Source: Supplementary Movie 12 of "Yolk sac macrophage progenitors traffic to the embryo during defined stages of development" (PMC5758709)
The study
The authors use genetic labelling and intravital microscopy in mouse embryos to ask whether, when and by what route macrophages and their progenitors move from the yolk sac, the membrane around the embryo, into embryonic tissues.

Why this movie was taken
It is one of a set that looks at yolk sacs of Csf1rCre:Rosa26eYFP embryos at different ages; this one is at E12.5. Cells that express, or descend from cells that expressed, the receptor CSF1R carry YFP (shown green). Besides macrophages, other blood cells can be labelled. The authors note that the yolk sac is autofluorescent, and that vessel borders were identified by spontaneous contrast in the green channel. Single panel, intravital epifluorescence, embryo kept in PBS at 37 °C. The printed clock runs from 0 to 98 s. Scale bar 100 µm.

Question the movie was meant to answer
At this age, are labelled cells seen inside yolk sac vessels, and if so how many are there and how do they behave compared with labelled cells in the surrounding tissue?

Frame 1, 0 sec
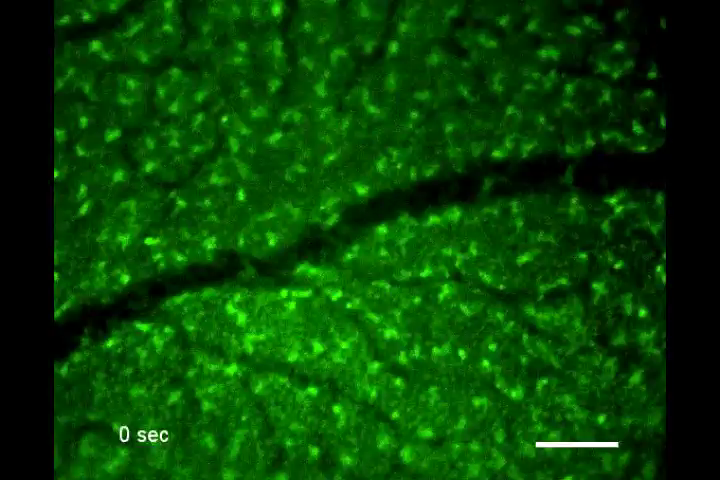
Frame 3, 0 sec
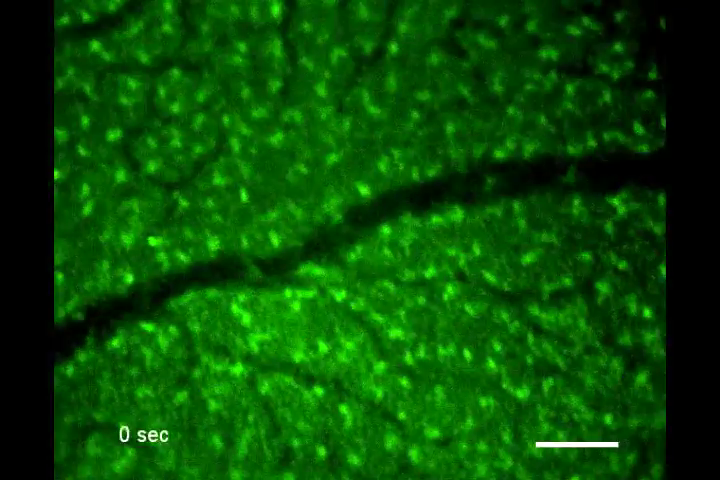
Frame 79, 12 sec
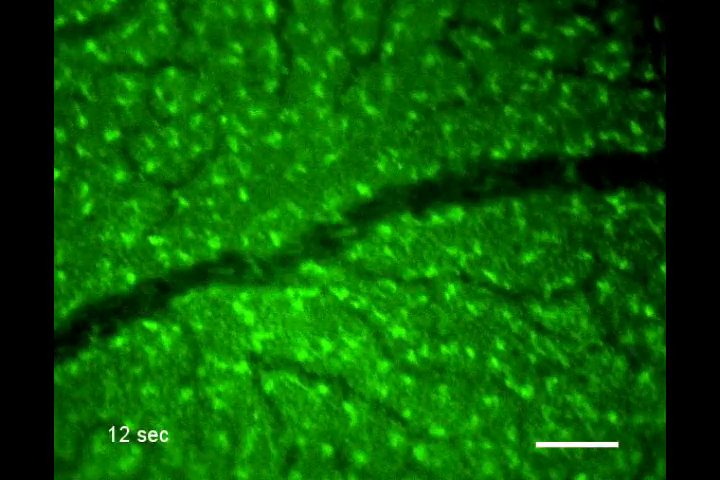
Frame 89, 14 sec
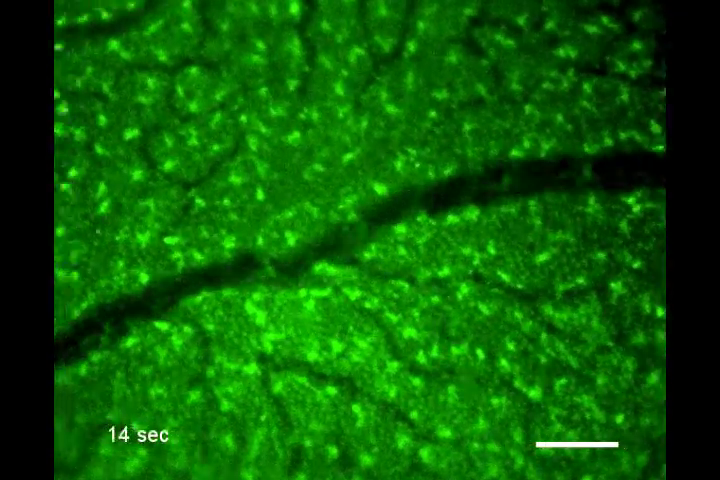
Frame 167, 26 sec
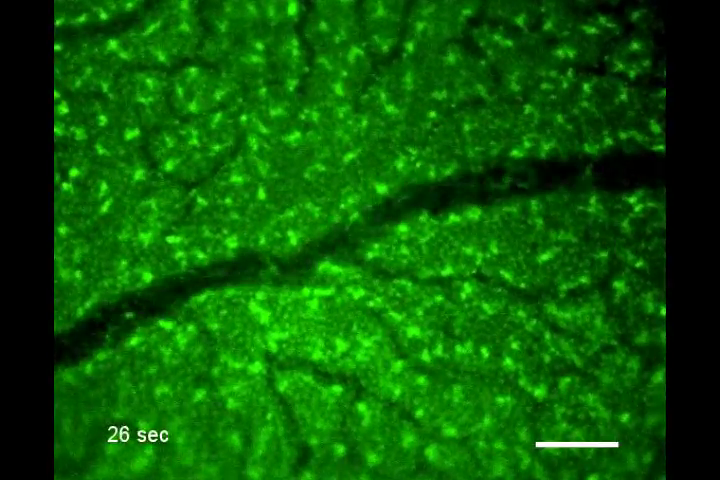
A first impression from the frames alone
Fixed strands span the perfused vessel and may be transluminal tissue pillars or bridging macrophages. Seen: the left-hand strand keeps its site for 98 s and moves with the wall during every slide, while labelled cells approach it, overlap it and continue downstream without stopping. The far-right profile also persists and moves with the sheet. Established: remodelling vascular beds can split vessels by intussusception, in which tissue pillars cross the lumen, often near branch points, and macrophages can sit on or bridge vessels in development. Inference: the left-hand strand's place near an apparent branch point and the passage of cells beside it are what a pillar would give. A perivascular macrophage lying over the vessel would look the same, because epifluorescence does not separate depths. The background does not mention such structures.

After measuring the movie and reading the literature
Fixed strands lie across a yolk sac vessel
In one mouse yolk sac vessel carrying blood, three faint strands stay fixed over the dark channel while blood cells appear on top of them in the image; they are more likely resident macrophages on or in the vessel, which the paper shows at higher resolution at another age, than pillars splitting it, but depth and cell identity could not be tested.

First, what could not be tested. The movie has no depth information, no endothelial or plasma label and no macrophage-specific label, so neither the pillar nor the macrophage reading can be proved. None of the three strands is clearly brighter than the autofluorescent tissue around it, none was shown joined to a labelled cell body, and the E9.5 movie failed as a negative control.

What is seen is solid. Three fixed profiles lie over the large vessel, one more than the first reader listed; only the left one clearly runs from wall to wall. After alignment to nearby tissue, which slides about 83 pixels, the left strand stays within two pixels in 308 of 308 decoded frames. It is not a camera or compression mark.

A pillar should displace blood, so passing cells should be fewer at its position. Bright transients number 16 at the left strand and 12 and 16 in neighbouring stretches, with amplitude close to open lumen and about twice that of static tissue, although the strand value was slightly the lowest of its row. In the slightly wider window around the strand, 23 peaks form 16 groups of frames, and only five groups are strong, such as frames 135, 239 and 365. None was followed from one side to the other, because cells move too far between frames and some frames nearly repeat. The strand measures 7-12.5 µm, wider than typical pillars of 1-2.5 µm, but blur makes this an upper bound. Together these make a pillar unlikely, without excluding it.

Macrophages fit better. The left strand has a splayed foot. Fixed profiles lie over dark vessels in two of five other movies, clearly in Movies 14 and 5, and doubtfully in Movie 4. In Movie 14 one thin bridge adjoins a bright cell and crosses a narrow vessel at 11 of 11 sampled times. The paper itself reports that mature macrophages extend dendrites into the yolk sac vessel lumen at E10.5, and its confocal figure shows one reaching most of the way across. An unlabelled fold, or the septum of the side branch, remains a serious rival because of the tissue-like brightness.

I conclude that the observation holds, the pillar is unlikely, and a macrophage on or in the vessel is the leading but unproven explanation, largely anticipated by the source paper. What would be new is a true wall-to-wall macrophage bridge at E12.5: two candidates, none shown to be inside the lumen. Fig. 5, which shows this experiment, does not plot it. A confocal stack with endothelial label would decide.

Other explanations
1) Unlabelled tissue over or beside the vessel, such as a mural or mesothelial fold, or the septum at the apex between main vessel and lower branch (about 20%). For: tissue-like brightness of all 3 strands; for L, the nearby apparent branch. Against: M and R have no clear branch beside them (by eye); splayed shape of L. 2) Transluminal pillar (about 10%). For: fixed, tissue-like brightness, apparent branch near L. Against: no deficit of transients at L (16 vs 12 and 16), amplitude close to open lumen, width above the 1-2.5 µm typical in PMC10706262. These do not exclude it: most transients are near threshold, light from cells beside a pillar spreads sideways, the width is an upper bound, and amplitude at L was slightly the lowest of its row. 3) Blood cell stuck in the lumen (about 4%): for, labelled blood cells exist; against, no movement in 98 s and contact with the wall. 4) Camera or compression artefact (about 1%): against, moves with tissue for 83 px.

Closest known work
Nearest: PMC5758709 (source, opened): macrophage dendrites in yolk sac vessel lumen, E10.5, Cx3cr1-Cre, confocal. Same tissue and cell family; differs in age, driver, resolution. Left as new, if real: persistence across the channel at E12.5 and E16.5, and a wall-to-wall bridge (1 candidate, Movie 14). PMC10706262 (opened): zebrafish transluminal pillars, 1.7 ± 0.7 µm wide; cites pillars in mouse embryos; warns that structures of several µm in wide-field images have been called pillars. PMC5341067 (opened): yolk sac EMP live imaging; cites yolk-sac macrophages mediating vessel anastomosis at E11.5; no fixed bridging strand in passages read. PMC11137303 (opened by keyword): extraembryonic vessel review; nothing on pillars or bridging macrophages returned. PMC4366375 (opened, but only the header was returned): mast cell protrusions into blood vessels, other cell and organ. PMC6026200, PMC8175082 (not opened; search openings): zebrafish pillars.

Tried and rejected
First registration failed on a library argument, rerun. Tracking single cells past the strand: not possible at this sampling. Apparent stop of a cell at frames 365-367: rejected, near-repeat pair. Brightness as proof of YFP: failed, tissue-like. E9.5 negative control in Movie 11: failed, motion blur. Treating the transient count as strict refutation of a pillar: rejected, most peaks near threshold and no depth. Literature searches for macrophages bridging vessel lumen found nothing closer than the source paper.

